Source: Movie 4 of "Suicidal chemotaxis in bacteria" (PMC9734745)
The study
The authors use dual-inlet microfluidic devices and automated cell tracking to study how surface-attached Pseudomonas aeruginosa (main strain PAO1), which move by pili-based twitching, behave in stable spatial gradients of antibiotics.

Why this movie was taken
To compare an antibiotic gradient with a gradient of products released by cells, alone and combined. Three panels; in each, plain tryptone broth (TB) flows through the upper half of the channel and the labelled medium through the lower half. Left: TB with ciprofloxacin at 10 times the minimum inhibitory concentration (10 X Cipro). Middle: 100% cell-free supernatant collected from antibiotic-free cultures grown in microfluidic channels. Right: that supernatant plus 10 X Cipro. Gradients form by diffusion across the channel (vertical in the frame), at right angles to the flow. Brightfield, 20X objective; cells appear bright on black, with no fluorescent marker. The field lies just downstream of the divider between the inlets. Printed clock 0 to 1298 min; scale bar 100 µm.

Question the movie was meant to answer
How do the movement and distribution of cells across the channel change over time in each of the three gradients?

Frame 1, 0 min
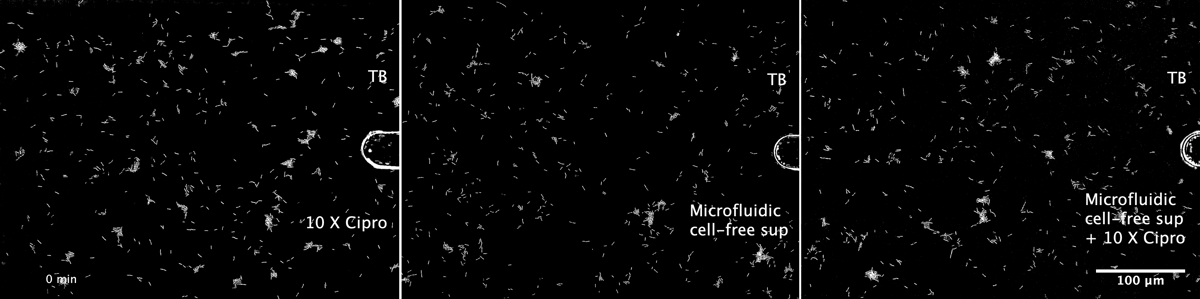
Surface-attached *Pseudomonas aeruginosa* cells are just starting out here, as a sparse population of separate rods on both sides of each channel. From other work, these cells twitch by extending type IV pili, anchoring the tips and retracting them to drag the body along. They can bias this slow crawling along chemical gradients by reversing direction, with the Pil-Chp system controlling the pili. Flow continually renews the medium, while diffusion between the two streams sets a gradient across the flow.

The three channels separate two cues. Ciprofloxacin traps DNA gyrase and topoisomerase IV on DNA, causing breaks, SOS induction, often filamentation, and death at high dose. The supernatant carries whatever cells released while growing without antibiotic, possibly including signals, metabolites or lysis products. The combination asks whether released products change how cells behave toward the drug.

At 0 min, cells lie on both the TB and treated sides of every panel with no obvious bias across the gradient. Most are short single rods or end-to-end pairs, probably dividing or recently divided, alongside a few small clusters, such as those in the supernatant half of the middle channel. I see no conspicuous filaments or dense lawn, so neither drug damage nor extensive growth is evident yet. A single frame cannot show movement.

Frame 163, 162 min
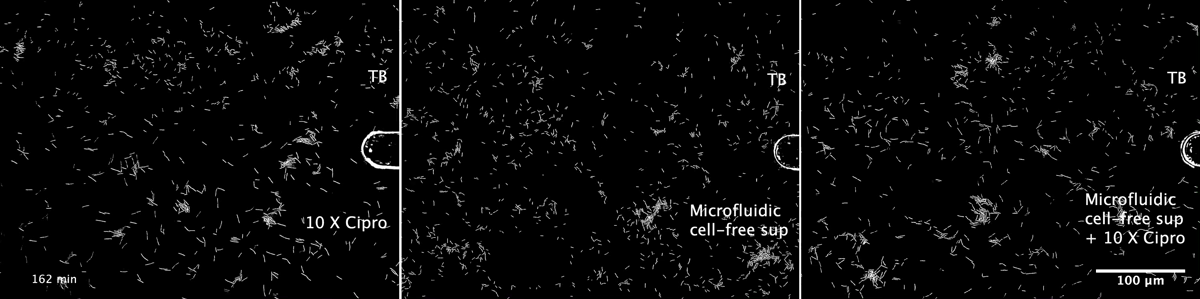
The cells are now separating by drug exposure. On the drug-free sides they grow and divide into more short rods, while on the ciprofloxacin sides they keep adding length but divide little. By 162 min cells in ciprofloxacin alone reach about 9 µm, against about 6 µm in TB, and supernatant plus drug gives similar but milder elongation from about 110 min. Supernatant alone leaves cells short and multiplying, so released products by themselves do not reproduce this effect. Probably gyrase-linked DNA breaks have induced SOS, whose inhibitor SulA blocks FtsZ-driven division while wall growth continues.

Both supernatant channels already show directed twitching. In the combined channel, 53 of the 60 visibly displaced cells around and just beyond the midline moved toward TB, and the TB edge gains cells while the strip beyond it does not. With supernatant alone, 49 of 63 did the same. Cells deeper in the combined drug side show no such bias, and clusters there splay outward. With ciprofloxacin alone, cells near the midline move without a clear preference, so unequal division could explain its density differences so far.

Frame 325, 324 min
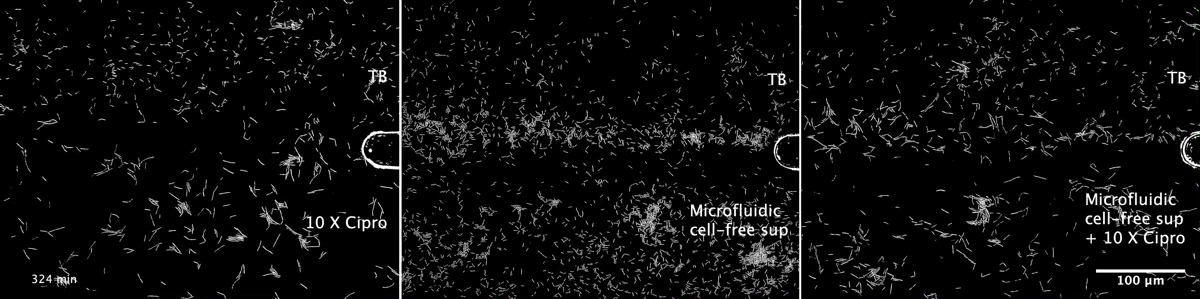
Cells in both supernatant channels are now redistributing across the gradient by twitching toward TB, away from released products. With supernatant alone, a band begins to form at about 216–243 min, then becomes dense just on the TB side of the midline, while the adjoining supernatant side stays sparse although its neighbours multiply. Of the cells displaced in and beside that strip, 107 moved toward TB and 43 toward supernatant, so emigration drains the strip as fast as division fills it. Cells deeper in the supernatant keep multiplying, so killing cannot easily explain the gap. The band is narrow near the divider and broader downstream, as expected if it follows a gradient widening by diffusion. Local detachment could contribute.

The combined channel repeats this with longer cells, still moving mainly toward TB (38 against 9), so ciprofloxacin exposure has not stopped them relocating. Ciprofloxacin alone forms no such band. Instead, cells thin out along the midline and its TB edge, while elongated cells persist on the drug side. A weak lean toward the drug may be starting there (62 against 37), but unequal division remains possible.

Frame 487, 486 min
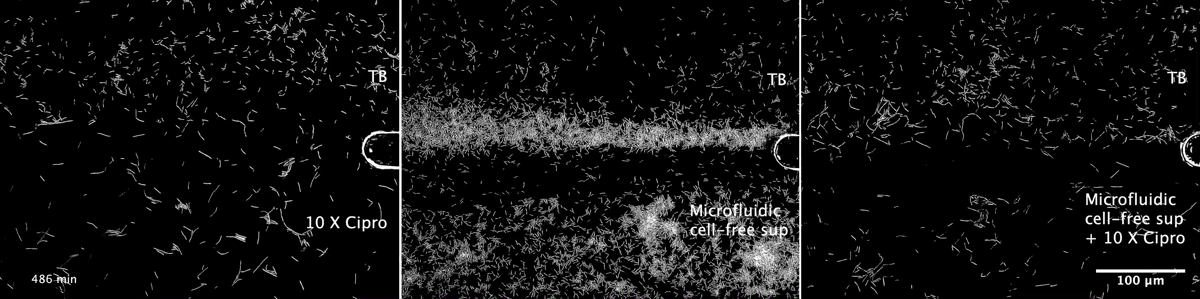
Local growth is now probably building on continued relocation in supernatant alone: the loose TB-side band steadily fills into a continuous, dense strip, while the adjoining supernatant strip stays nearly empty. Cells there still leave toward TB (123 moves against 38), whereas cells on the TB side of the band show no reliable bias, so movement out of supernatant remains the best-supported source. Deeper supernatant cells multiply into packed microcolonies and roughly triple their cover, while the TB interior stays sparse. Supernatant therefore supports growth and attachment well, and neither starvation in it nor a general growth advantage in TB explains the band.

Both ciprofloxacin sides instead lose cells and bundles. In the combined channel, the central drug-side cluster persists to about 405 min and then dwindles, consistent with delayed lysis or detachment; in other work, fluoroquinolone-induced SOS switches on pyocin genes whose lysins burst the producers (PMC8609362). Long cells remain along its TB edge, where the earlier movement toward TB fades to no clear bias and the population does not thicken. With ciprofloxacin alone, no TB-side band forms; the elongated cells scattered around the midline now move more often toward the drug than away (56 against 32).

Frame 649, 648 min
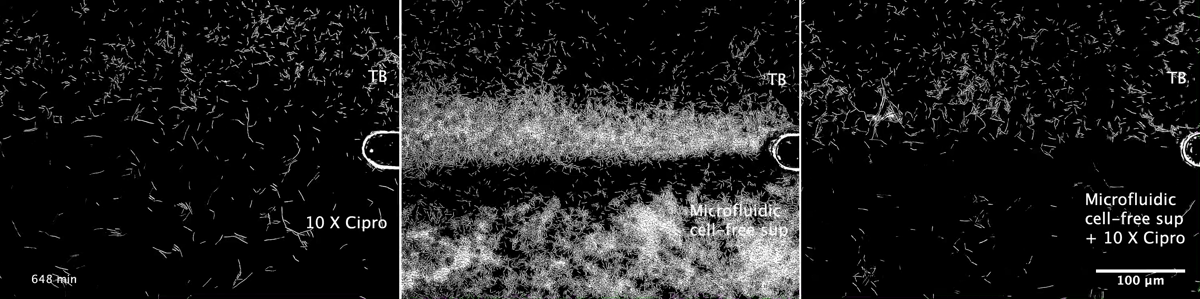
Growth now dominates in supernatant alone, while the avoidance pattern persists. The TB-side band packs into a nearly confluent layer and its edge creeps toward the supernatant, probably because dividing cells push outward. Deeper microcolonies merge into a patchy lawn. Between these two growing populations, the depleted strip narrows from roughly 70 to 40 µm but holds only scattered single rods. Cells living on both sides argue against a toxic zone. Rods in the strip keep leaving toward TB (79 moves against 20), though weak attachment there remains possible.

In the combined channel, the TB-side population now starts to thicken, right up to a sharp border at the midline. Division probably continues where drug is low; cells near the border no longer move preferentially either way. The residual drug-side cluster gradually breaks up, consistent with lysis or detachment. With ciprofloxacin alone, the TB interior grows by about as much, but fewer cells gather at its edge and those around the midline move mainly toward the drug (60 against 27). Opposing cues from released products may therefore be holding the combined border in place, a guess this comparison supports but does not prove.

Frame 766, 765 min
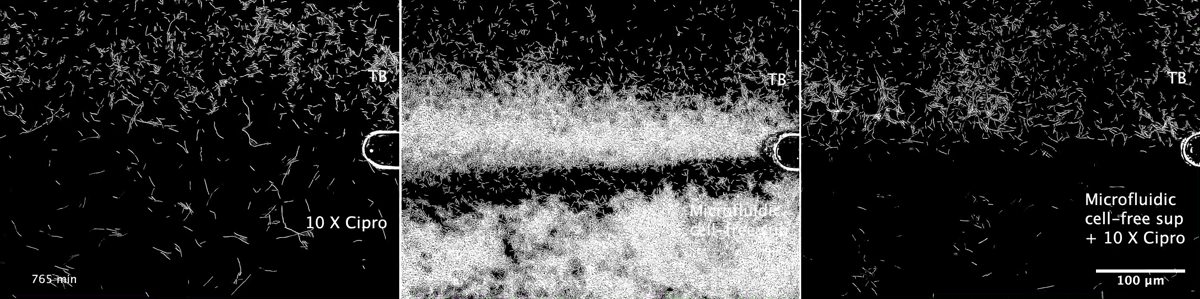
Cells along the TB edge of the combined channel now reverse their bias: of those displaced around the border, 46 moved toward the drug and 11 toward TB, opposite to the first hours. Few yet pass far beyond the midline, so the population still stops sharply there as drug-side survivors dwindle. Division probably continues on the TB side, where the tight knot loosens into a broader patch, and crowding could add to the drug-ward shift. With ciprofloxacin alone, the TB population also thickens, forming a looser edge set farther back. Cells between that edge and the midline move mainly toward the drug (38 against 14), while many elongated cells deeper in the drug barely move. Drug-limited division could therefore contribute to both borders even as cells try to cross them.

In supernatant alone, deeper microcolonies fuse into a nearly confluent lawn, while the TB-side band packs tighter and its looser edge spreads into TB. The depleted strip narrows from roughly 40 to 20 µm as both populations encroach. Single rods inside it still move mainly toward TB without founding lasting clusters, supporting active clearance rather than a barrier to entry, though brief attachment remains possible. Attraction to some nutrient fresher in TB cannot be excluded, but the vigorous supernatant lawn makes gross starvation unlikely.

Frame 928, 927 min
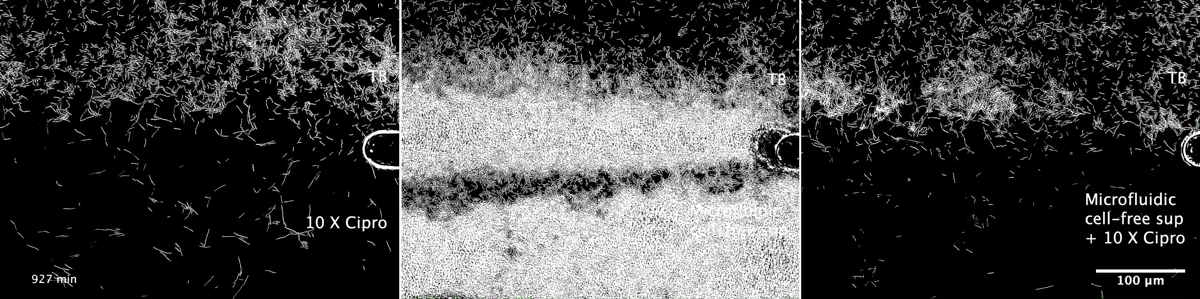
In supernatant alone, growth is now overtaking the avoidance pattern. The depleted strip fills from both edges and within: rods there become more numerous, lobes of the supernatant lawn broaden, and by about 874–901 min they bridge to the TB-side band, leaving dark pockets by 927 min. Division and crowding probably push cells in faster than twitching clears them. The strip therefore was not permanently uninhabitable, though the dense lawns may also have altered the local gradient. The TB-side band becomes confluent and widens into TB. Its newly speckled texture may mean stacked or upright cells, but this view cannot confirm that.

In the combined channel, TB-side cells pack into patches close to the midline, with long cells along their edge. From about 850 min the first new rods appear beyond the midline in the nearly empty drug half, several of them short and isolated, so they could be twitching pioneers or cells settling from the flow. With ciprofloxacin alone, the densest growth lies deeper in TB. Cells around its edge and the midline move mainly toward the drug (55 against 13), yet their numbers there do not build up, while several deeper filaments hardly move, probably arrested or dead. Drug-limited division alone does not readily explain the different borders, so released products probably still help gather cells near the combined one.

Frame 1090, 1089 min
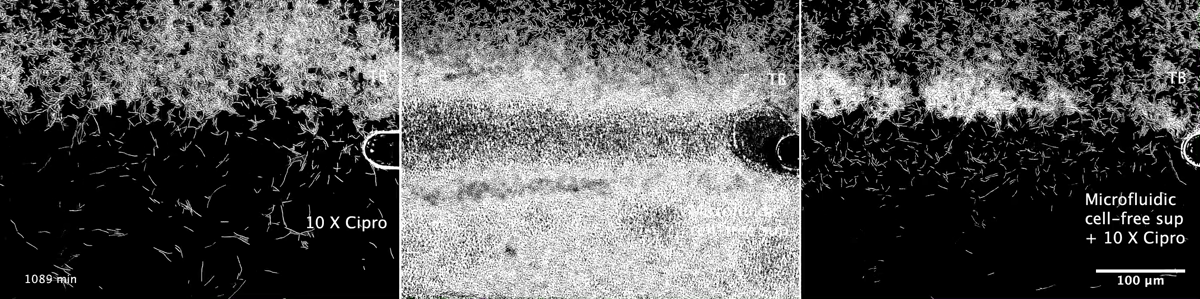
Cells are now spreading past the TB-side border into the drug halves, and they do so by directed movement. In the combined channel, rods accumulate steadily beyond the midline, where drug-ward moves outnumber TB-ward ones 53 to 20, even as the patches behind them pack into dense, sharply edged colonies. The early movement away from this mixture is thus reversed. With ciprofloxacin alone, the TB population approaches confluence, while more elongated cells appear beyond its edge, moving drug-ward 74 times against 14, among older filaments that hardly move. A preference this consistent, absent among cells deep in TB, points to twitching biased toward ciprofloxacin. Crowding, cells settling from the flow and some local division may add to the numbers.

In supernatant alone, growth nearly closes the depleted strip, leaving faint remnants mainly downstream. The new dark zone is separate: it develops from about 982 min inside the densest TB-side band, where rods give way to dots. Upright or stacked cells in a thickening biofilm probably alter the brightfield contrast, though detachment cannot be excluded.

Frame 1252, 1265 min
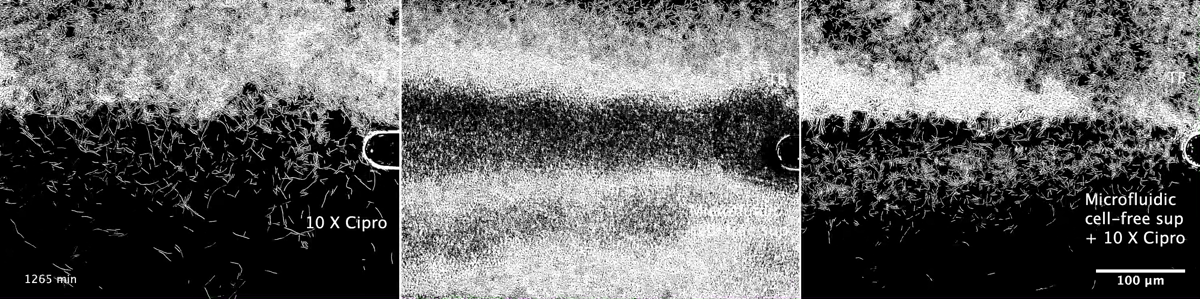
Cells are now pushing into the drug halves in force. With ciprofloxacin alone, elongated cells steadily increase in number beyond the TB edge and thin out with depth, and displaced cells there move drug-ward 99 times against 21. In the combined channel, they build a distinct band past the midline, densest roughly 40 µm from the TB-side colonies, with a thinner zone between and few cells deeper. Drug-ward moves dominate here too, 104 to 19. Simple crowding should leave most cells against the colony edge, so offset and direction together favour biased movement toward ciprofloxacin, even against released products, ending where drug probably arrests or kills them. In the study's other movies, ciprofloxacin alone also draws cells into an offset band, and a reversal-defective pilG mutant largely fails to enter, which fits chemotaxis rather than spillover. Local division or cells settling from flow could still contribute.

In supernatant alone, the lawns close the last of the depleted strip. The TB-side dark zone widens and deepens gradually, and similar patches join within the supernatant lawn. Dense dots still fill these zones, supporting thickening biofilm and altered optical contrast over wholesale detachment, though cell loss remains possible.

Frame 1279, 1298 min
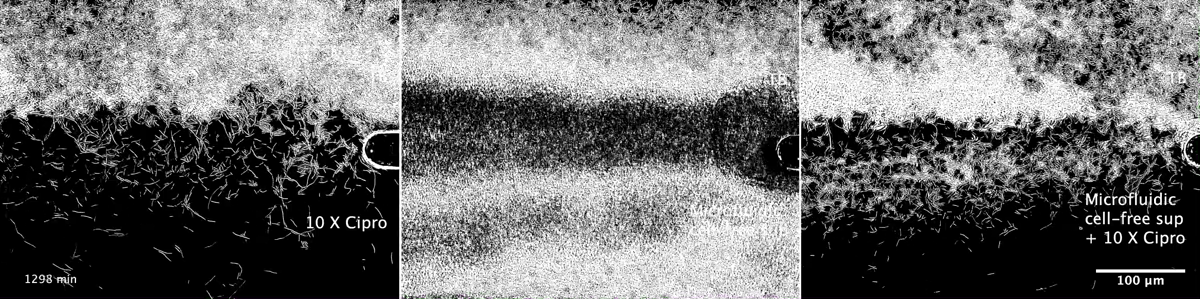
In the combined channel, cells beyond the midline continue to build up in the drug half and are now gathering into clumps and short strands separated by gaps. The band thickens, and its leading edge still advances by about 10 µm in this last half hour. The few cells that can still be followed go on moving drug-ward, so cells are not yet simply piling up at a fixed line. Few lie much deeper, where ciprofloxacin probably limits them. Pili and matrix could hold the clumps together, and some local division is possible. The thinner zone behind the band persists even as the TB-side colonies merge into a straighter front, again favouring biased movement over simple spillover.

With ciprofloxacin alone, elongated cells crowd and tangle just past the TB edge, thinning gradually with depth without a clear offset band, though such a band does form with ciprofloxacin alone in another movie of this study. Deeper filaments change little, consistent with arrest or death.

In supernatant alone, no clear new redistribution occurs. The dark zone keeps its dots; its shade varies together with the whole channel, so focus or lighting rather than the biofilm probably causes these short changes. Growth has masked the earlier avoidance pattern.

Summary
Surface-attached *P. aeruginosa* redistribute through pili-driven twitching, division, crowding and drug-induced loss, whose balance changes over the movie. Cells start sparse on both sides of each channel. By 162 min, ciprofloxacin-exposed cells elongate with little division, probably through SOS-blocked septation, while cells in supernatant alone stay short and multiply. Near the midline of both supernatant channels, cells already move mainly toward TB. From about 216–243 min, supernatant alone forms a TB-side band beside a sparse strip, although cells deeper in supernatant keep growing. The combined channel forms a similar border of longer cells by 324 min, and its drug side is nearly empty by 765 min.

Movement toward ciprofloxacin then emerges, first with ciprofloxacin alone (from about 324–486 min), later in the combined channel (from about 650 min at the border and 930 min beyond it). In supernatant alone, lawns bridge the strip from about 874–901 min and later close it. By 1298 min cells form a tapering fringe with ciprofloxacin alone, but an offset, clumped band with the combination.

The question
The movie largely answers this. With ciprofloxacin alone, drug-side cells elongate and thin out, TB-side cells grow, and cells near the midline increasingly move into the drug (486, 765, 1089, 1298 min). With supernatant alone, cells leave the supernatant side of the midline for TB, about three moves to one, and keep the adjoining strip sparse (162, 324, 486 min) until growth hides the pattern (1089 min). With both, cells first move toward TB (162, 324 min), lose that bias (486, 648 min), then move into the drug half and build a band (1089, 1298 min), so attraction to ciprofloxacin eventually overrides avoidance of released products.

Direction is clearer than mechanism. Division, crowding, attachment and loss still add to the densities, and avoidance of released products cannot be fully separated from attraction to something fresher in TB.

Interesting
The depleted strip in supernatant alone lies between two growing populations (324, 765 min), and its cells keep leaving toward TB. Deep supernatant cells accumulate faster than those deep in TB, so starvation or toxicity is unlikely. Cells may respond to gradient steepness. I am fairly confident of the bias, less of the cue. Following *pilG* and *pilA* mutants in this gradient, and adding nutrients back to the supernatant, would test this.

The combined channel's bias reverses over the movie, and later than drug-ward movement begins with ciprofloxacin alone (486, 765, 1089 min). Released products may offset the attraction at first, or cells may need drug exposure before responding. Confidence is moderate for the reversal and low for its cause. The offset band itself need not require supernatant, because ciprofloxacin alone produces one in another movie of this study. Varying drug and supernatant doses independently, with a gradient dye and cell tracking, would separate these.

The combined drug side is almost bare by 765 min, whereas elongated cells persist with ciprofloxacin alone, although both start with similar cover. Deep cells there showed no consistent movement toward TB, so lysis or detachment is more likely than departure. Released products might promote either, but flow could matter. Replicates combining lineage tracking, a lysis reporter and effluent counts would distinguish these.

